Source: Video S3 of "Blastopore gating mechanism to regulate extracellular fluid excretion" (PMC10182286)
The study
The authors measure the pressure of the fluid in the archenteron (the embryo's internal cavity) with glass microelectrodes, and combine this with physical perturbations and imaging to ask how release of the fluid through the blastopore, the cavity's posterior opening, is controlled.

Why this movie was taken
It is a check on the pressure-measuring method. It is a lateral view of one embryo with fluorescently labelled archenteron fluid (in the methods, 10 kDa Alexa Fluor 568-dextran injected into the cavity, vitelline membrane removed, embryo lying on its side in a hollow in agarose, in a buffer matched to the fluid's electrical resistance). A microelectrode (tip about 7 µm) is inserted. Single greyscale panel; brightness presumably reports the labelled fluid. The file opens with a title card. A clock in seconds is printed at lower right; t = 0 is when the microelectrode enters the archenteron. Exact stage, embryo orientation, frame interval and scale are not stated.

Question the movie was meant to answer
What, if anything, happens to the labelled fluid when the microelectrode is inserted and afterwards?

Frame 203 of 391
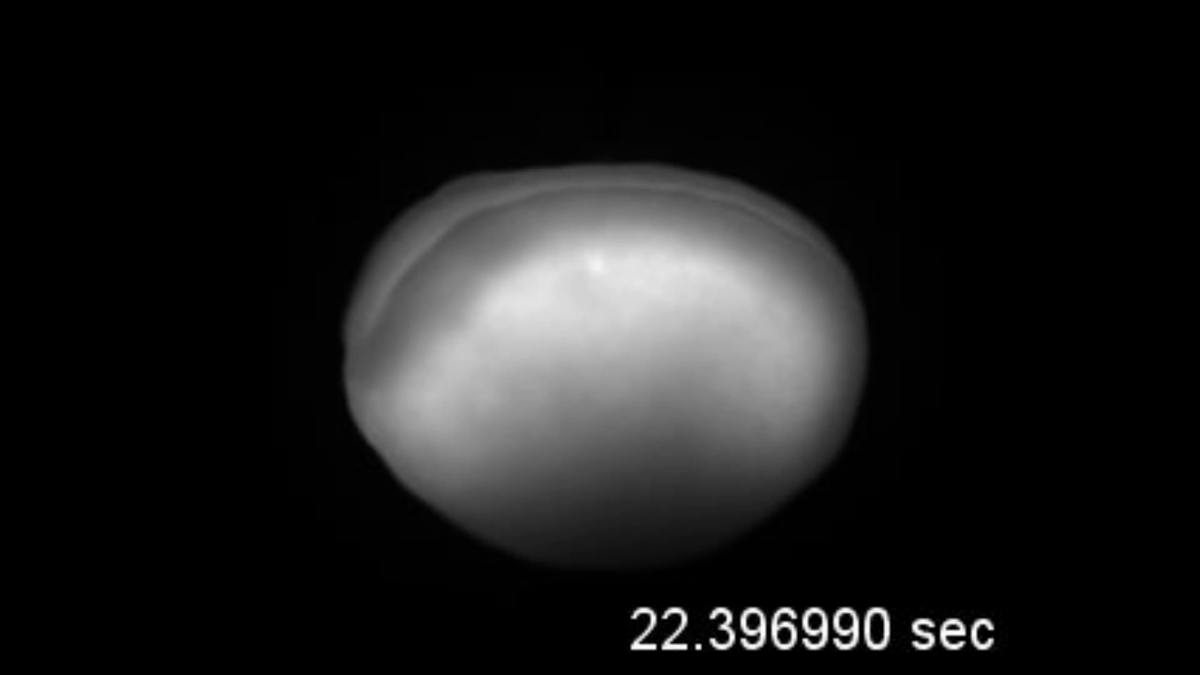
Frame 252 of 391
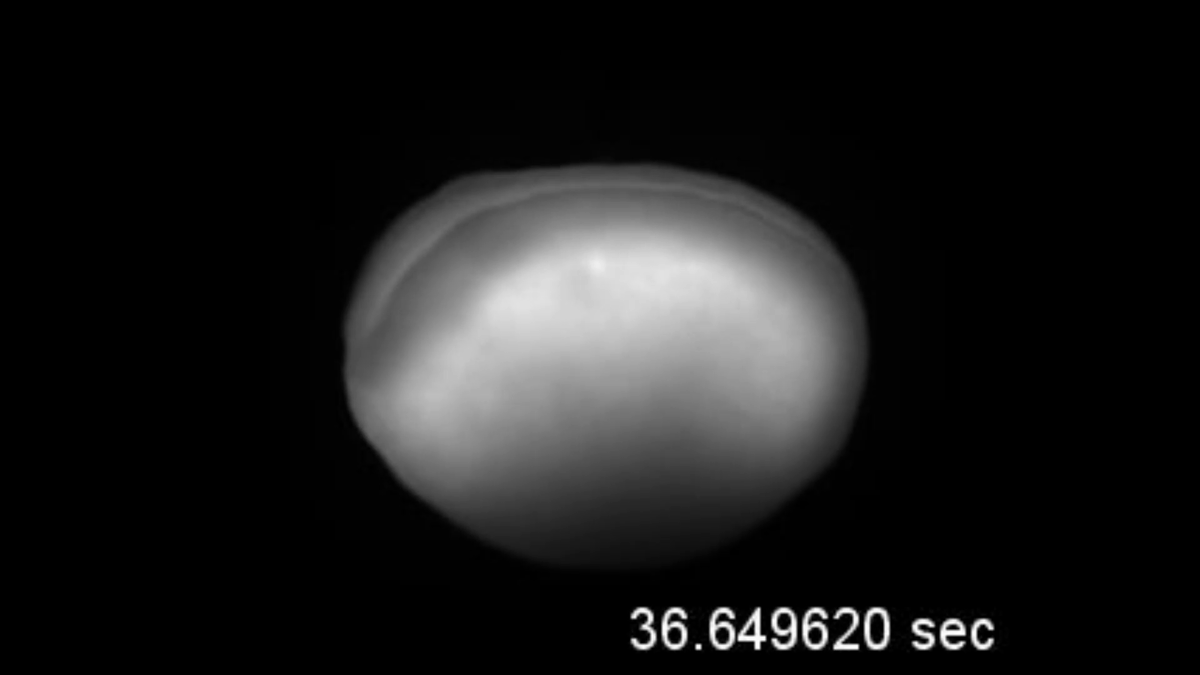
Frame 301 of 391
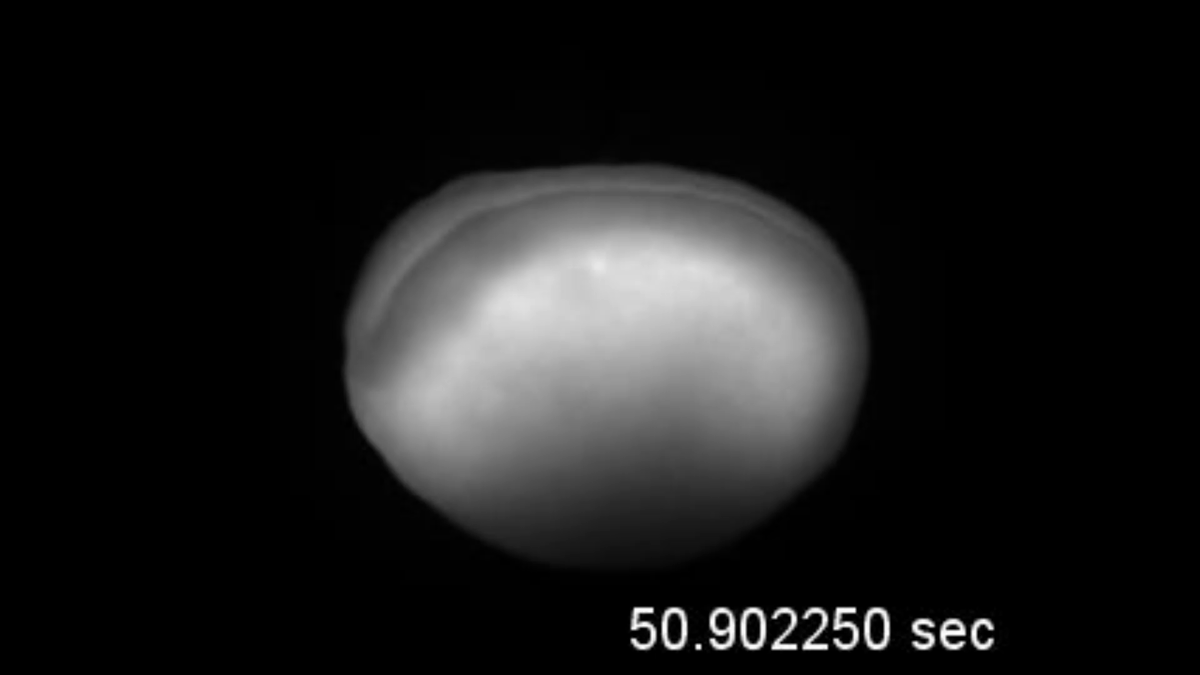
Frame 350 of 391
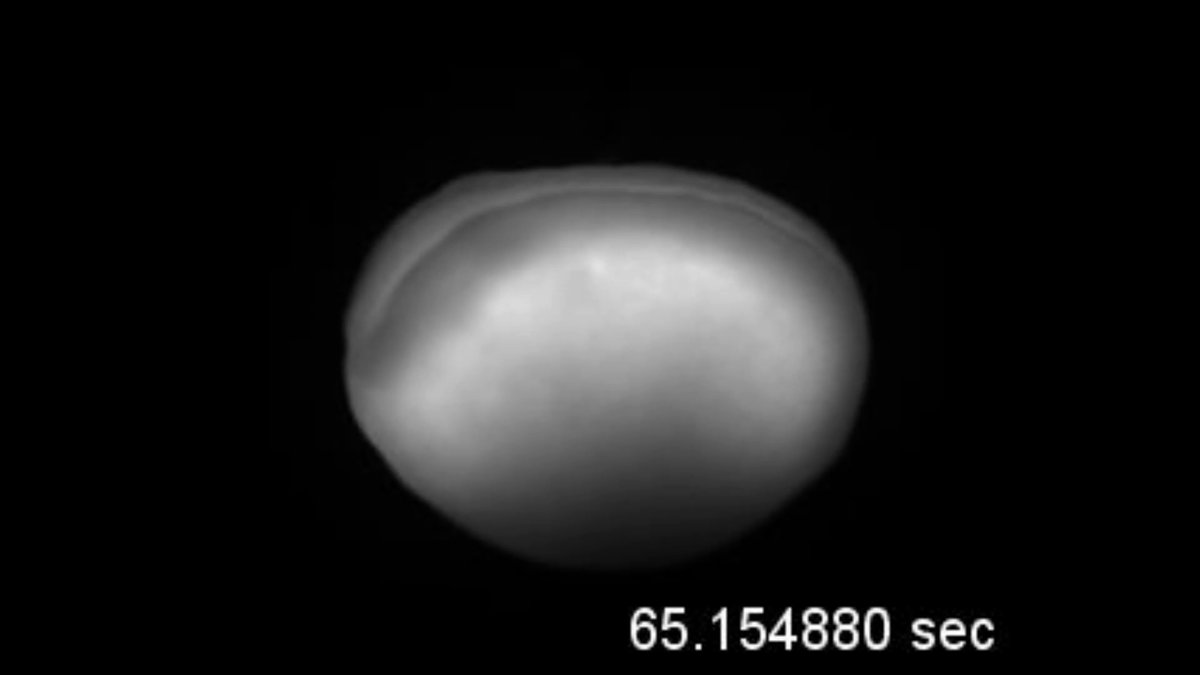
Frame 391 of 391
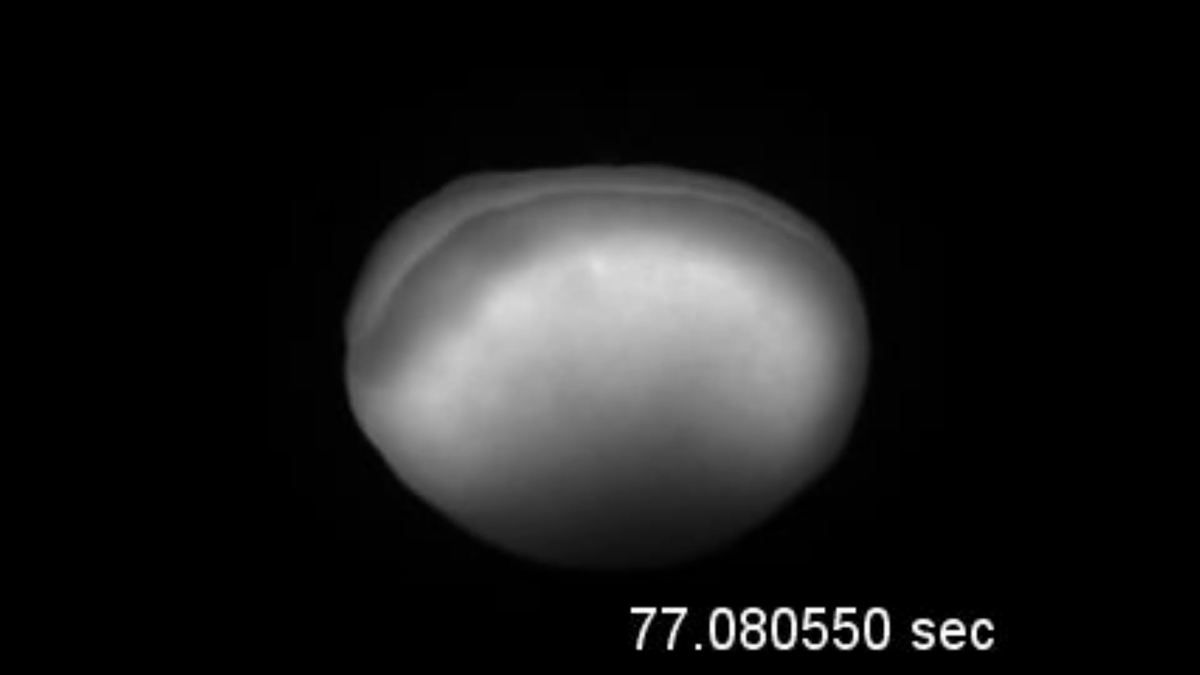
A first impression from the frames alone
A delayed, local loss of dextran brightness begins long after the mechanical rebound and has not clearly levelled off at the end. Seen: the cavity is steady from about 8 to 22 s. From roughly 27-30 s the patch around the contact dims, by about 1% at 37 s, 3% at 51 s, 5-6% at 65 s and 7% at 77 s (earlier notes), while the rest of the cavity stays within about 1%. The delay and confinement argue against uniform bleaching, lamp drift or a prompt puncture leak. Inference, with several live causes: (a) tissue near the puncture contracts and thickens, hiding more of the fluid; (b) unlabelled filling solution leaves the electrode and dilutes dextran locally; (c) labelled fluid enters the electrode or escapes toward the viewer; (d) the flank tilts slightly. Cause (a) would be an active wound response. Cause (b) or (c) would mean the measurement itself exchanges fluid with the cavity. The title's claim of no leakage does not address any of these.

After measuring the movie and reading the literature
Frog embryo flank draws in around pressure probe
In one frog embryo, about 20 to 30 seconds after a fine pressure-measuring electrode was pushed in, the surrounding tissue began to draw in towards the electrode and the glowing fluid beneath looked dimmer over a widening area, in a movie published only to show that no fluid leaks.

First the limits: one embryo, no inhibitor, no uninserted control, and none of four other movies able to test it. The movement is measured; its cause is not.

The movie was published to show that a microelectrode enters the embryo's fluid-filled gut cavity without leakage. The first reader saw a late, local loss of brightness around the contact. It is there: flat to ±0.1% from 12 to 20 s, then -7.6% by 73 s, while the right arch gains about 1%. The dimming widens, passing -0.5% at 22 s beside the electrode, 39 s at 80-100 px and 68 s at 140-160 px. Nearby rings fit constant speed, but all eight fit a diffusion-like law from 24 s better, so I do not claim a constant-speed wave.

What separates the reader's causes is tissue motion. Of 102 tracked points 40-120 px from the contact, 94 move inward, against 106 of 204 far away. Area shrinks 7.5% within 120 px and 12.4% within 62 px by 74 s, after none at 17-21 s over 120 px. Of 288 trial centres more than 100 px away, none shrinks as much. Imposing the dimming on a still image gives no convergence (+0.11%). Dilution, dye loss and tilt cannot draw tissue in from opposed sides, though they could add to the dimming. No halo appears outside.

Some measurements cut against a simple picture. Inward motion is weak on the right; the strongest shrinkage lies about 50 px below the tip; dimming and strain agree well in time but only moderately in space (rho 0.40). Axial creep of the electrode cannot be measured. The insertion push darkened nearby tissue but gave no convergence over its trackable part.

The best reading is a delayed contraction of the wall around the electrode, whose compacted tissue hides fluid. That it is active is inferred from the rest before it starts and from precedent: Xenopus epithelia contract 10-20 s after cell lysate, for 30-90 s, using myosin II (PMC12516192), and wounds send F-actin and calcium waves (PMC10918254).

The source paper reports only no obvious leakage; Figs 1, 2 and S1-S3 do not show the response. Its example pressure trace is flat after insertion, but comes from another recording. This is a known kind of response in a new setting, seen once.

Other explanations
(b) Dilution by electrode solution. For: patch starts at the tip; the all-ring front fits r² from 24 s, as spreading by diffusion would. Against: cannot move tissue inward (dim-only +0.11% against -7.5%); 20 s of no change. As main cause 4%; an added contribution is not excluded.
(c) Dye loss into the electrode or leakage. For: embryo mean falls 1.3% from 8 to 76 s. Against: halo outside does not brighten (1.67 to 1.63), silhouette area -0.2%, loss is local. 2%; a small leak straight towards the viewer is not strictly excluded.
(d) Tilt, drift or focus. For: drift of about 2 px, bright right edge, weaker convergence on the right. Against: opposed motion from left, above and below; dimming survives registration. 3%.
(e) Axial creep or pull of the electrode making a dimple. For: tissue beside the tip darkens during the insertion push (210 to 177 at the 50-70 px ring, ring following the tip). Against: in the trackable part of that push (frames 115-119, up to 20 px displacement) tissue moves as a block with no convergence (-0.35 to +0.83% within 120 px), and there is a 20 s rest. Tracking failed at the deepest push, so this is only a partial test. 5%.
(f) Local bleaching: would not move tissue; <1%.

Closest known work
Nearest: PMC12516192 (opened, passages read; Joshi 2025). Lysate or nucleotides make Xenopus epithelium contract from late blastula to neurula, starting 10-20 s after application and continuing 30-90 s, myosin II dependent, through P2RY2; it says laser, electrical and lysate stimuli act alike (Joshi 2010) and that contractility spread 7 mm/h over about 100 µm (Kim 2014). Same: delay, duration, competent tissue, inward movement. Different: perfused agent, not an electrode in the wall of a pressurised cavity.
PMC10918254 (opened, passages read; Sepaniac 2024): wounds send calcium and F-actin waves at 12-27 µm/s, undamped, F-actin almost at once. Here: 22 s lag, limited range; early front about 15 µm/s only on an inferred scale.
PMC6560504 (opened): calcium-contraction model, background.
PMC4210000 (Kim 2014) could not be opened; Joshi 2010 not found. What is left as new: this response during servo-null electrode measurement, seen in one embryo.

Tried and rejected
Rejected: whole-cavity bleaching or lamp drift after insertion; motion faked by dimming (template-matching control); patch as registration artefact; chance convergence elsewhere (0 of 288 distant centres); leak halo.
Withdrawn: my earlier 'near-constant speed' claim. Spread by the square root of time counted from puncture still fits poorly (r²/t rises across rings), but counted from about 24 s it fits all eight rings better than a line.
Failed or partial: S2 strain, push test at depth, first tracking script, one run without output.

